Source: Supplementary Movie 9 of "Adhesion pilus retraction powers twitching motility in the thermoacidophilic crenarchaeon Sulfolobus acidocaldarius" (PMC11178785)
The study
The authors film live Sulfolobales cells on glass at high temperature and, mainly in Sulfolobus acidocaldarius, use deletion strains and fluorescent labelling to study type IV pili (thin filaments on the cell surface) and how they relate to cell behaviour on a surface.

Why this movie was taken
To look at a second species with the same labelling method. The cells are wild-type Saccharolobus solfataricus P2, adhered to glass. Surface proteins are labelled non-specifically with Alexa Fluor 568 NHS-ester, which reacts with exposed lysines, so it can mark the cell surface and any protein filaments on it. It is not specific to one structure. Imaging is by instant structured illumination microscopy (iSIM). There is a single panel in greyscale; contrast appears inverted, so labelled material looks dark on a lighter background. One frame every 0.5 s; printed clock 0.0 to 32.5 s. Scale bar 2 µm.

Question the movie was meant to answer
Are filaments visible around these cells, do the filaments or the cells change over time, and if so, is there any relation between the two?

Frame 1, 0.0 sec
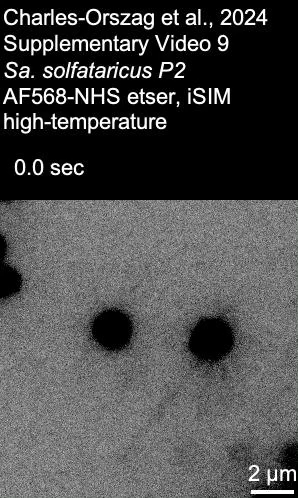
These are Saccharolobus solfataricus cells, archaea that live in hot, acidic springs, resting on heated glass. Each cell is enclosed by a membrane of tetraether lipids and a protein S-layer. In related Sulfolobales, several thin filaments pass through this coat: adhesive pili, Ups and threads, and the rotating archaellum. In well-studied bacterial type IV pili, motor ATPases add pilin subunits to extend the filament and remove them to retract it, which can pull a cell along. Archaeal pilus gene clusters lack a dedicated retraction ATPase, yet the adhesive Aap pili of S. acidocaldarius are reported to drive twitching, with a single ATPase proposed to power both extension and retraction (PMC11178815, PMC11607397). NHS-ester dye can tag lysines on both the coat and the filaments, so the movie can test in this second species whether filaments change length and whether cell bodies move with them.

At the start, two well-separated, roughly spherical cells about 2 µm wide sit on the surface, with parts of others at the field edges. Their bodies are saturated with label, so the S-layer cannot be resolved. The right-hand cell has a faint, uneven fringe, and a weak, straight oblique streak begins about 1.5 µm from it and runs for several micrometres, on the side facing down and toward its neighbour. This is probably a filament, but it is faint and has no clear attachment to the cell. One frame cannot show whether anything is moving.

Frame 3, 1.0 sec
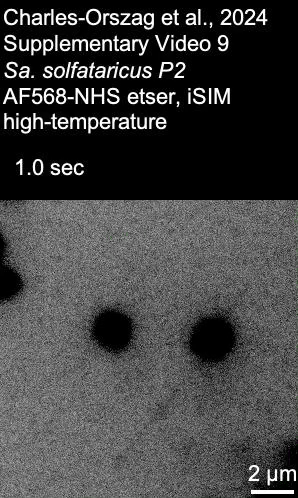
Neither central cell crawls during this first second. Both bodies hold their shape, and their positions change by less than 0.1 µm. These small shifts differ between cells, so they are not simple stage drift, but they are too small to call traction. The oblique streak near the right-hand cell stays on the same line in all three frames, clearest at 0.5 s, and spans about 4.5 µm, more than two cell widths. That strengthens the reading of a real labelled filament, since noise would not recur there and a free filament in hot liquid should diffuse away. It is probably held on the glass, perhaps as an adhesive pilus. Its line, extended, meets the right-hand cell, but the stretch of roughly 1.5 µm nearest the body is not resolved, and the dye cannot say which filament type it is.

Its apparent length and the cell's faint fringe vary only within the noise, against a background that also darkens, so neither extension nor retraction can be claimed. A filament can therefore lie near a cell without visibly moving it, at least over one second.

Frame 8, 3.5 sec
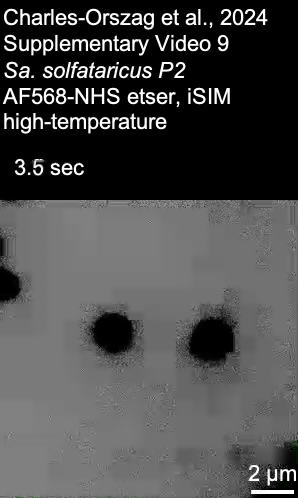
The right-hand cell stays anchored over these 2.5 seconds, while the left central cell settles by about 0.1 µm down the field. The left-edge cell shows a similar small shift and the right-hand cell does not, so it may be a slight settling or a local distortion of the field rather than crawling. The squared-off edge of the right-hand cell at 3.5 s is compression, not a change in its envelope. The filament candidate still lies on the same line at 1.5, 2.0 and 3.0 s. It is clearest at 2.0 s, and its line points at the right-hand cell. That alignment makes it more likely to belong to this cell, although the stretch between them remains unresolved. Its far end, about 6 µm from the cell's edge, keeps its position, as expected for a filament stuck to the glass. It cannot be seen at 2.5 or 3.5 s, but compression has erased fine detail there, so its absence is not retraction.

The right-hand cell also shows a denser fuzz on its upper side from 1.5 s onward, recurring in later frames. This could be short or out-of-focus surface filaments, or labelled material on the coat. So far, no filament change is paired with cell movement.

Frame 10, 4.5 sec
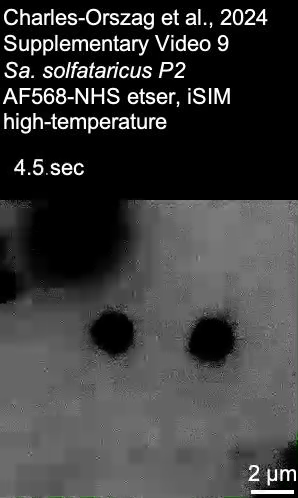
A labelled body from the liquid above is now passing beside the two attached central cells. Its blurred edge enters at the top of the field at 4.0 s, and by 4.5 s it lies above the gap between the left-edge cells and the left of the two central cells. It is probably an unattached cell above the focal plane, since defocus would explain its soft outline and apparent width of about 5 to 6 µm, though a clump is possible. It travelled roughly 4 µm in 0.5 s, several times what diffusion would typically give a cell this size in hot water. Convection or archaellum-driven swimming could move it; two frames cannot separate them.

The two central cells do not shift as it passes, so they are firmly held to the glass. The fuzz on the right-hand cell's upper side persists, supporting material fixed to that cell. The filament candidate cannot be followed with confidence here, so this motion cannot be tied to any filament.

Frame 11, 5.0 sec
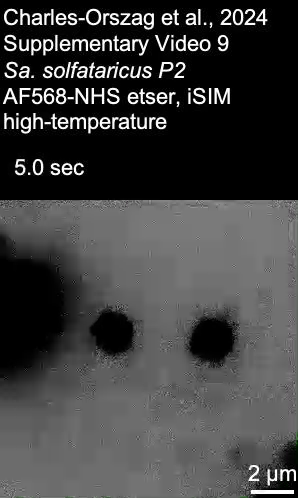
The unattached body keeps moving through the liquid, now heading down and toward the left-edge cells. By 5.0 s its blurred outline covers most of them and is partly out of the field. It covered roughly 4 to 5 µm in 0.5 s, about the same pace as before. Sustained motion like this argues further against diffusion alone, but fits either convection or swimming. Related Sulfolobus can swim at tens of µm per second using the archaellum, so this speed does not decide between them.

Both central cells hold their positions, as expected if adhesion resists any flow around them. The small bump on the left central cell's side is cut off along a compression block, so it is not a reliable protrusion. The right-hand cell's upper fuzz persists, but no filament can be traced, so filament dynamics remain untested here.

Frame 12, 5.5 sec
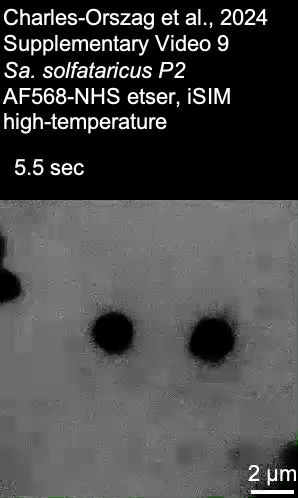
The unattached body leaves the field within this half-second, while the attached cells stay put. Its trailing edge must have moved at least 3 µm past the left border, consistent with its earlier pace, although it could also have risen out of focus. It never paused or settled, so it did not adhere here, and whether it swam or was carried by convection stays open.

The left-edge cell reappears with a sharp outline, and a second labelled edge lies just above it, probably a neighbour mostly outside the field. The body therefore passed over without dislodging it. Both central cells keep their spacing, and the left one is round again, which supports reading its bump as a compression artefact.

A fine fringe a few tenths of a micrometre deep surrounds the left central cell, and the right-hand cell's upper fuzz persists. Short filaments could explain both, but so could glare from the saturated coat. The streak is not traceable, so no filament change can be compared with the cells' stillness.

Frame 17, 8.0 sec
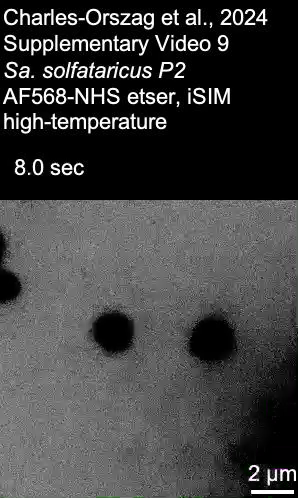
The attached cells remain anchored, while a second labelled body arrives from the liquid. For two seconds nothing translocates: both central cells keep their outlines and spacing, and the right-hand cell's flat top at 7.5 s is compression. Then, between 7.5 and 8.0 s, a blurred mass enters from the side beyond the right-hand cell and hides the cell in the lower corner. It reaches about 3 µm into the field and spans more than 6 µm along its edge, so it is probably a strongly defocused cell or a clump. One frame cannot tell swimming from convection, and neither central cell yields as it approaches.

A faint oblique mark recurs from about 6.0 s and most clearly at 7.0 and 7.5 s below the right-hand cell, toward its neighbour, on the same line as the filament candidate. This is probably the same filament, still held on the glass. The half nearer the cell shows best, and the far half is too weak to measure, so its length cannot be compared with the start. Filament change remains unpaired with cell movement.

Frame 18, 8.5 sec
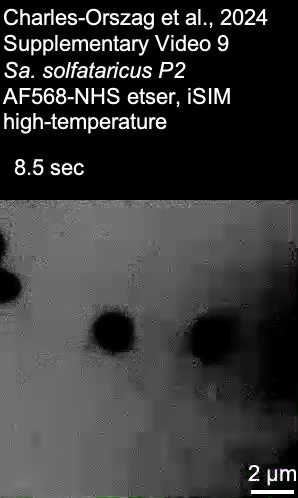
The second unattached body keeps moving through the liquid, now travelling up the field alongside the right-hand cell. Its densest part shifts from near the lower corner to beside that cell, and its upper edge advances about 5 µm in 0.5 s. That is similar to the first body's pace, but the first moved down the field and away to the left. Opposing directions a few seconds apart make one steady current less likely. Archaellum-driven swimming or changing convection could still explain both, and because this body is so defocused its speed is only approximate.

The right-hand cell stays centred in the same place, and the left central cell and left-edge cells also hold, so attachment again withstands a close passage. The right-hand cell's apparent broadening toward the body is overlapping out-of-focus signal, not deformation. That haze and heavy compression erase its upper fuzz and the filament candidate, so neither can be judged to have retracted or detached.

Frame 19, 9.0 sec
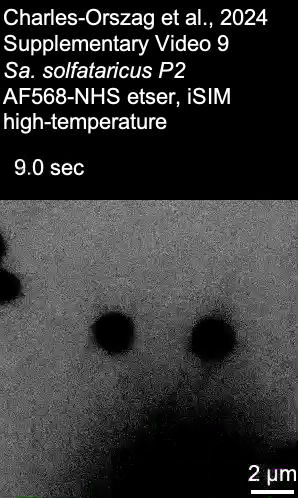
The unattached body now lies below the right-hand cell, having cleared that cell's side and spread about 8 µm across the lower field. If it is the same body, its densest part went roughly 6 to 7 µm down and leftward in 0.5 s, reversing the upward course I inferred at 8.5 s. A swimming cell could turn this quickly, but so could an eddy, or a second body may have replaced the first, so the earlier argument against convection from opposing directions is weaker than I stated.

The two central cells still hold their places, and the right-hand cell is round again, confirming that its broadening was overlapping haze. Its upper fuzz is back, so that material was hidden rather than lost. A faint tapering mark also leaves its underside, pointing down and slightly toward its neighbour. This may be the base of a filament, possibly the earlier candidate, but one hazy frame cannot show that it has just extended, and the cell does not move with it.

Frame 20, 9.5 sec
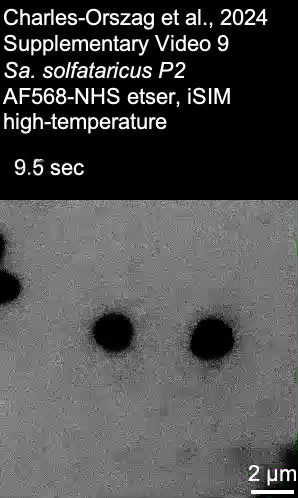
The second unattached body has gone from view within this half-second, and the attached cells it passed are all still in place. Its haze has cleared from the whole lower field, so it either moved several micrometres out of the field or rose well above the focal plane. Like the first body, it did not settle on the glass here. The cell in the lower corner, hidden since 8.0 s, is visible again at the edge, so it was covered rather than swept away. Both central cells keep their positions and spacing, so adhesion has now held through two close passages.

The tapering mark under the right-hand cell does not persist: only a short fuzz remains there, part of a fringe around the cell. This weakens my reading of it as a filament base, since the body's haze could have produced it. Retraction cannot be inferred, because compression has smoothed the area where the filament candidate lay. No filament change can be paired with cell movement.

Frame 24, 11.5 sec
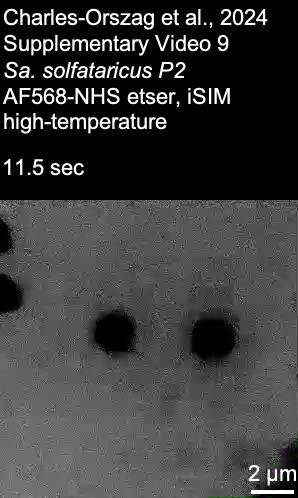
The cells at the left edge separate, the first clear movement by apparently attached cells. Their visible edges are nearly touching at 9.5 s. The gap opens progressively, with the largest step between 9.5 and 10.0 s (about 0.4 µm) and further steps of about 0.2 µm up to 11.0 s, and reaches roughly 0.9 µm. The upper cell moves farther into the field and away along the edge, while the lower shifts about 0.3 µm the other way. The central cells stay within about 0.1 µm, so stage drift cannot explain this. Pilus traction, release of a cell-cell contact, or rocking on a loose attachment could, but most of both cells lies outside the field and no filament is visible between them.

Faint oblique streaks recur beneath the right central cell from 10.0 to 11.0 s, clearest at 10.5 s. They lie on the line of the earlier candidate, so that filament has probably stayed in place on the glass for about 11 s. The cell does not move with it. By 11.5 s the field darkens, perhaps from another defocused body, and compression blurs the streaks, so their fading is not evidence of retraction.

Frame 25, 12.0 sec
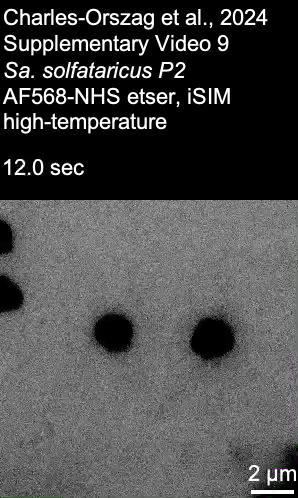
The attached cells hold still, and the separation of the two left-edge cells has stopped for now: their gap stays at about 1 µm. A brief shift followed by a pause fits a cell rocking on a loose attachment or a cell-cell contact letting go. It would also fit a short pull by a filament, but none is visible between them.

The darkening I tentatively assigned to another defocused body lifts across the whole field at once, with no outline passing through, so it was more likely an imaging or compression effect.

With fine detail restored, the right central cell again carries a fringe, including fuzz on its upper side, so this labelled material stays with the cell. A very faint oblique mark remains possible below it, toward its neighbour, near the earlier streaks. That would fit filaments still held on the glass, but it is too close to the noise to measure length, and the cell does not move.

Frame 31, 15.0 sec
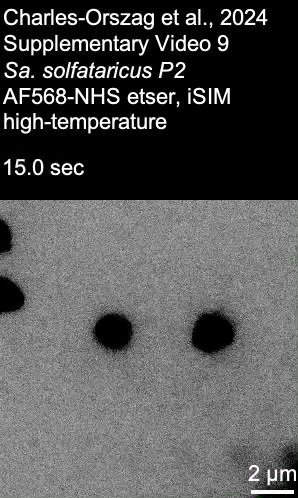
The right central cell shifts its body for the first time, about 0.26 µm upward, away from the filament candidate below it. It creeps from about 13.0 s, and the largest step, about 0.1 µm, falls between 14.5 and 15.0 s. The left central cell moves less than 0.05 µm and the left-edge pair barely changes, so stage drift cannot account for it.

Two filament-like signals change around this shift. On the leading side, a faint mark lies 1 to 1.5 µm beyond the body from 12.5 to 14.0 s, above the persistent fuzz, where nothing stood out before. On the trailing side, the oblique streak that has kept its line on the glass since the start is still present up to about 14 s, then loses roughly half its contrast by 15.0 s, as the cell takes its largest step. A patch of label fixed near the corner cell does not fade with it, so bleaching alone is an unlikely cause. This is the first possible pairing of filament change and movement. The cell could be pulled by a leading filament, or freed as a trailing tether lets go or leaves the glass, and both could act together. The leading mark is not traceable by 15.0 s and neither filament can be followed shortening, so the pairing does not show which one moved the cell.

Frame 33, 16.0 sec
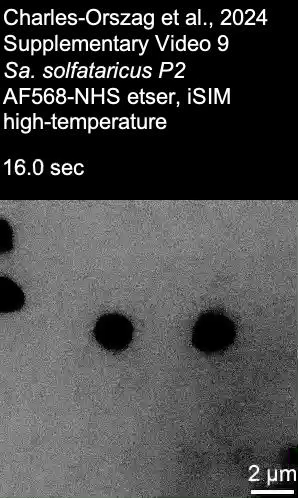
The right central cell has stopped after its upward shift: it stays within about 0.05 µm of its 15.0 s position, neither continuing nor springing back. Sustained traction would have carried it further, and free rocking would probably have returned it, so a short slip into a new resting position fits best for now. A brief filament pull or a released tether could each have caused that slip. The left central cell also holds, and the gap between the left-edge pair barely changes.

At 16.0 s a faint patch lies 1 to 2 µm beyond the right cell's upper fuzz, near where the wisp was suspected. If it is the same filament, complete retraction did not drive the shift, which weakens that pairing, but it is too faint to trace to the cell. Haze also deepens toward the lower right by 16.0 s. Being graded, it is probably another defocused body approaching, though no outline is visible yet.

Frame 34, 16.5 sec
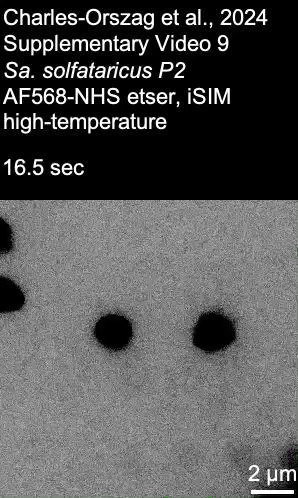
The right central cell keeps its new resting position for another half-second, with its body and spacing from the left central cell unchanged within about 0.1 µm. This further supports a short slip into a stable attachment rather than continuing traction. The left-edge pair also shows no clear shift.

The deepening haze toward the lower right clears without any outline entering the field, so a cell passing well above focus or an imaging effect would both fit. With fine detail back, the right cell's upper fuzz remains as a short tuft, but the faint patch beyond it is gone, so it was not a steadily visible filament. The oblique streak on the trailing side does not recover: only a trace remains on its old line, although the diffuse patch of label beside the corner cell is as strong as before. The trailing filament has therefore probably detached, lifted out of focus or been withdrawn around the time of the slip, and these cannot be told apart here.

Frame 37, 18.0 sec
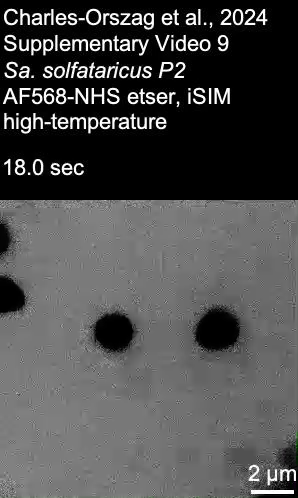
The right central cell is moving again, by about 0.2 µm, this time mainly sideways, away from its left neighbour, with a smaller upward part. Most of it is one step of about 0.14 µm between 16.5 and 17.0 s, followed by slower creep to 18.0 s. The left central cell moves less than 0.05 µm, so stage drift is not the cause. My reading of a single slip into a stable attachment was premature: two shifts separated by a pause, the first upward and the second mostly sideways, fit pulls toward different anchors, or stepwise release of tethers with the body settling differently each time. Free jiggling is less likely, since neither shift reversed.

At 17.5 s a faint wisp reaches roughly 1 µm beyond the cell's upper fuzz, near the earlier suspected one. Its recurrence makes a filament there somewhat more plausible, perhaps a pilus under tension. However, the main step came before this sighting, and by 18.0 s compression has smoothed the area, so neither shortening nor traction can be shown. The upper left-edge cell begins to draw back toward the border at 18.0 s.

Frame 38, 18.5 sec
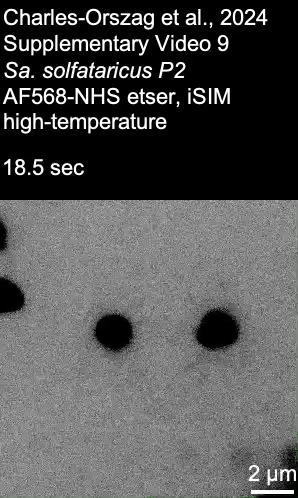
The right central cell pauses again after its sideways shift, staying within about 0.05 µm of its 18.0 s position. It has not sprung back, so this still looks like stepwise movement between resting positions, whether by intermittent pulling or by tethers letting go one at a time. Its flattened upper shoulder at 18.0 s coincides with a compression block and is not a change in the envelope.

With fine detail restored, a short oblique streak is visible below this cell, running down and toward its neighbour within about 1 µm of the body. It lies closer to the cell than the earlier filament candidate, whose own line on the glass is no longer distinguishable from the background. The new streak may be the base of another filament or of the same one in a new position, so it does not show that the original filament stayed on the glass. A weak spot also lies about 1 µm beyond the upper fuzz, where the wisp was suspected, but no continuous link to the cell can be traced. Shortening on the leading side remains untested.

The upper left-edge cell withdraws further: its visible edge has receded about 0.3 µm since 17.5 s and less than half of its earlier area remains in view.

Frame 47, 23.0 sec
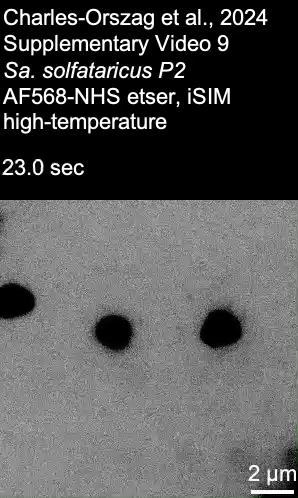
The lower left-edge cell now makes an abrupt shift. It moves about 0.3 µm farther into the field and 0.2 µm down the edge within the half-second from 20.0 to 20.5 s, then creeps until about 22.5 s, about 0.5 µm farther in altogether. Its upper neighbour, already receding, keeps withdrawing in the opposite direction, and barely any edge remains at 23.0 s. The pair is therefore separating again, in bursts. The lower cell's second downward step makes simple back-and-forth rocking less likely. Pilus traction or stepwise release of tethers could explain it, but no filament is visible ahead of it or between the pair.

The right central cell creeps another 0.15 µm away from its stationary left neighbour, mainly by 19.5 to 20.0 s, and rests from about 21.0 s. At 20.0 s, two short oblique marks lie about 1.5 to 2 µm beyond its upper fuzz, and at 20.5 s a compact mark lies instead off its flank facing the left neighbour. They could be filament segments or passing labelled material, since none joins the cell and all are lost in the smoothed frame at 21.0 s. Neither shortening nor traction can be read from them.

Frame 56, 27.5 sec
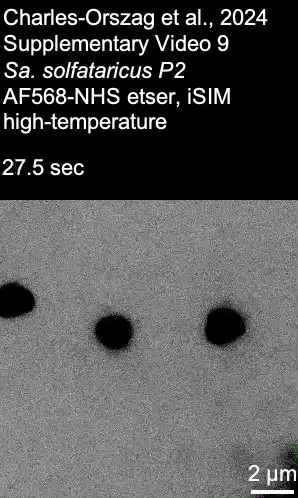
The right central cell shifts again, by about 0.2 µm up and away from its left neighbour, after resting from about 21 to 25.5 s. It moves mainly upward from 26.0 to 27.0 s, then takes its clearest sideways step, about 0.1 µm, by 27.5 s. The left neighbour holds within about 0.05 µm, so this is not drift. Shifts with pauses have now accumulated without reversing over about 15 s, alternating between upward and sideways, which makes random jiggling less likely than intermittent pulling or successive tether release. The change of direction could reflect a new anchor taking the load, or the body pivoting around one.

A short tuft persists on this cell's upper side. At 26.5 s, during the upward step, a faint wisp continues from it to roughly 1 to 1.5 µm from the body. That is where a leading filament would lie if it were pulling, but by 27.0 s compression has smoothed the area, so no shortening can be measured and traction remains a guess.

The lower left-edge cell stays in its new position, showing that its earlier burst ended without a return. Its upper neighbour flickers at the border and is out of view by 27.5 s.

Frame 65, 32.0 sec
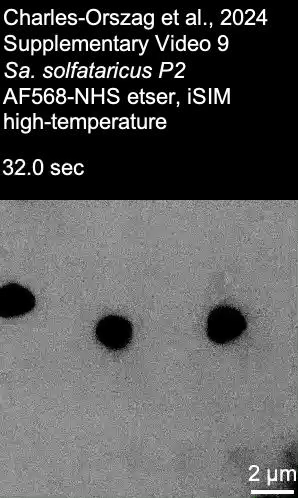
The right central cell has nearly come to rest after its stepwise shifts. It creeps only about 0.1 µm farther up and away from its left neighbour, mostly by 29.0 s, then holds through 32.0 s. The left central cell and left-edge cell keep their places, so attachment is stable across the field.

While the right cell is still, labelled material becomes more noticeable beyond its upper tuft. A diffuse patch at 30.0 s and a faint streak at 31.0 s precede a wisp reaching about 1.5 µm from the body at 32.0 s. Since the first leading mark at 12.5 s, the sideways position of these marks has stayed within about 0.2 µm while the cell moved about 0.6 µm sideways, so they have not simply been carried along as a fixed tuft on the coat. One or more filaments aligned toward an anchor on the glass would behave this way, with the body pivoting beneath. The marks stay about 2.1 to 2.4 µm from the cell's centre, so they give no sign of shortening, although glare hides anything closer. The wisp at 32.0 s appears after the creep has stopped and has blocky, compressed edges, so it cannot have driven that step by visibly shortening. A filament holding the cell, or one between pulls, would fit; traction remains a guess.

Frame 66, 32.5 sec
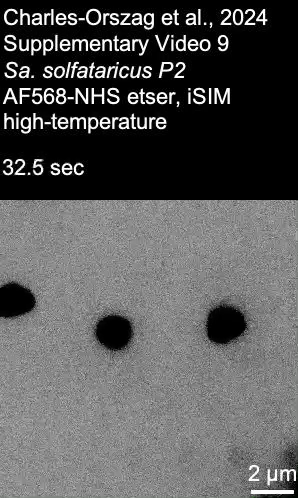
The attached cells stay at rest in this last half-second, and the right central cell holds within about 0.05 µm. The wisp beyond its upper side is no longer traceable, leaving only the short tuft of about 0.5 µm. Fine detail is better preserved here than at 32.0 s, so smoothing alone does not explain the loss. Retraction would need roughly 2 µm/s or more, faster than the 1 µm/s or so typical of bacterial type IV pili, and the cell did not move with it. A filament swinging out of focus, or a wisp exaggerated by compression, is more likely.

Over the whole movie, filament-like marks come and go, mainly around the right cell, and that cell moves in steps, upward and away from its neighbour, without returning. The closest match between the two is at 12.5 to 15.0 s, when a leading mark appeared, the cell began to move and the long-lived trailing streak faded. No mark could be followed shortening as the cell moved, so pilus traction remains possible but unproven here; stepwise tether release fits equally well.

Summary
*Saccharolobus solfataricus* cells hold to hot glass through their protein-coated surface, probably helped by adhesive filaments. NHS-ester saturates the cell bodies and leaves only faint marks around them. For about 9.5 s the attached cells moved less than about 0.3 µm, even as unattached bodies passed (4.0–5.5 s and 8.0–9.5 s). Two nearly touching left-edge cells then separated, from 9.5 to 11.0 s and again from 18.0 to 22.5 s, including an abrupt step by the lower cell at 20.0–20.5 s; the upper one had left view by 27.5 s. From about 13 s the right central cell moved in small steps with pauses, alternately upward and sideways away from its left neighbour, and came to rest after about 29 s. From first to last frame it moved roughly 1 µm, while the left central cell shifted less than 0.2 µm, so drift explains little of it. Pilus traction or stepwise tether release could move a cell this way.

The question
This movie answers partly. Filaments are very probably present. A straight streak about 4.5 µm long, pointing at the right cell, is clear at 0.0–3.0 s, and its nearer half stays on the same line until about 14 s. From about 12.5 s, fainter marks recur 1 to 1.5 µm beyond this cell's opposite, leading side (12.5–14.0, 17.5, 26.5 and 31.0–32.0 s). None is clearly joined to a cell. In labelled *S. acidocaldarius* carrying only adhesive pili, filmed the same way, similar fine filaments do join cell bodies, so the missing link here may be a matter of contrast. Cells also move: the left-edge pair (9.5–11.0, 18.0–22.5 s) and the right cell (13.0–15.0, 16.5–21.0, 26.0–29.0 s).

The best-supported relation is one sequence: a leading mark appears at about 12.5 s, the cell starts to move at 13 s, and the trailing streak fades by 15–17 s, while a fixed patch of label does not. This fits a leading filament pulling, a trailing tether letting go, or both. No filament can be followed shortening during a step, and a single sequence does not establish cause. Aap pili of *S. acidocaldarius* are reported to power twitching (PMC11607397), which makes traction plausible but does not show it here.

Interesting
First, neighbouring cells differ in mobility: the right cell crept while the left stayed put. They may differ in tether number or filament activity. I am confident of the difference, not the cause. Tracking many wild-type and pilus-deletion cells with uncompressed, brighter filament imaging would test it.

Second, the left-edge cells parted in bursts, which could mean contacts breaking or cells being pulled apart. I am confident they separated but unsure why, since both lie partly outside the field. A wider field and mutants lacking Ups or adhesive pili would help.

Third, both saturated central bodies look about 15–20% narrower at 32.5 s than at 0.0 s, steadily, and their fringes are weaker. Photobleaching is likelier than real shrinkage, and would also make filaments harder to see late in the movie; I am moderately sure. Measuring raw intensity, comparing lower light doses, and sizing cells by brightfield would separate these.

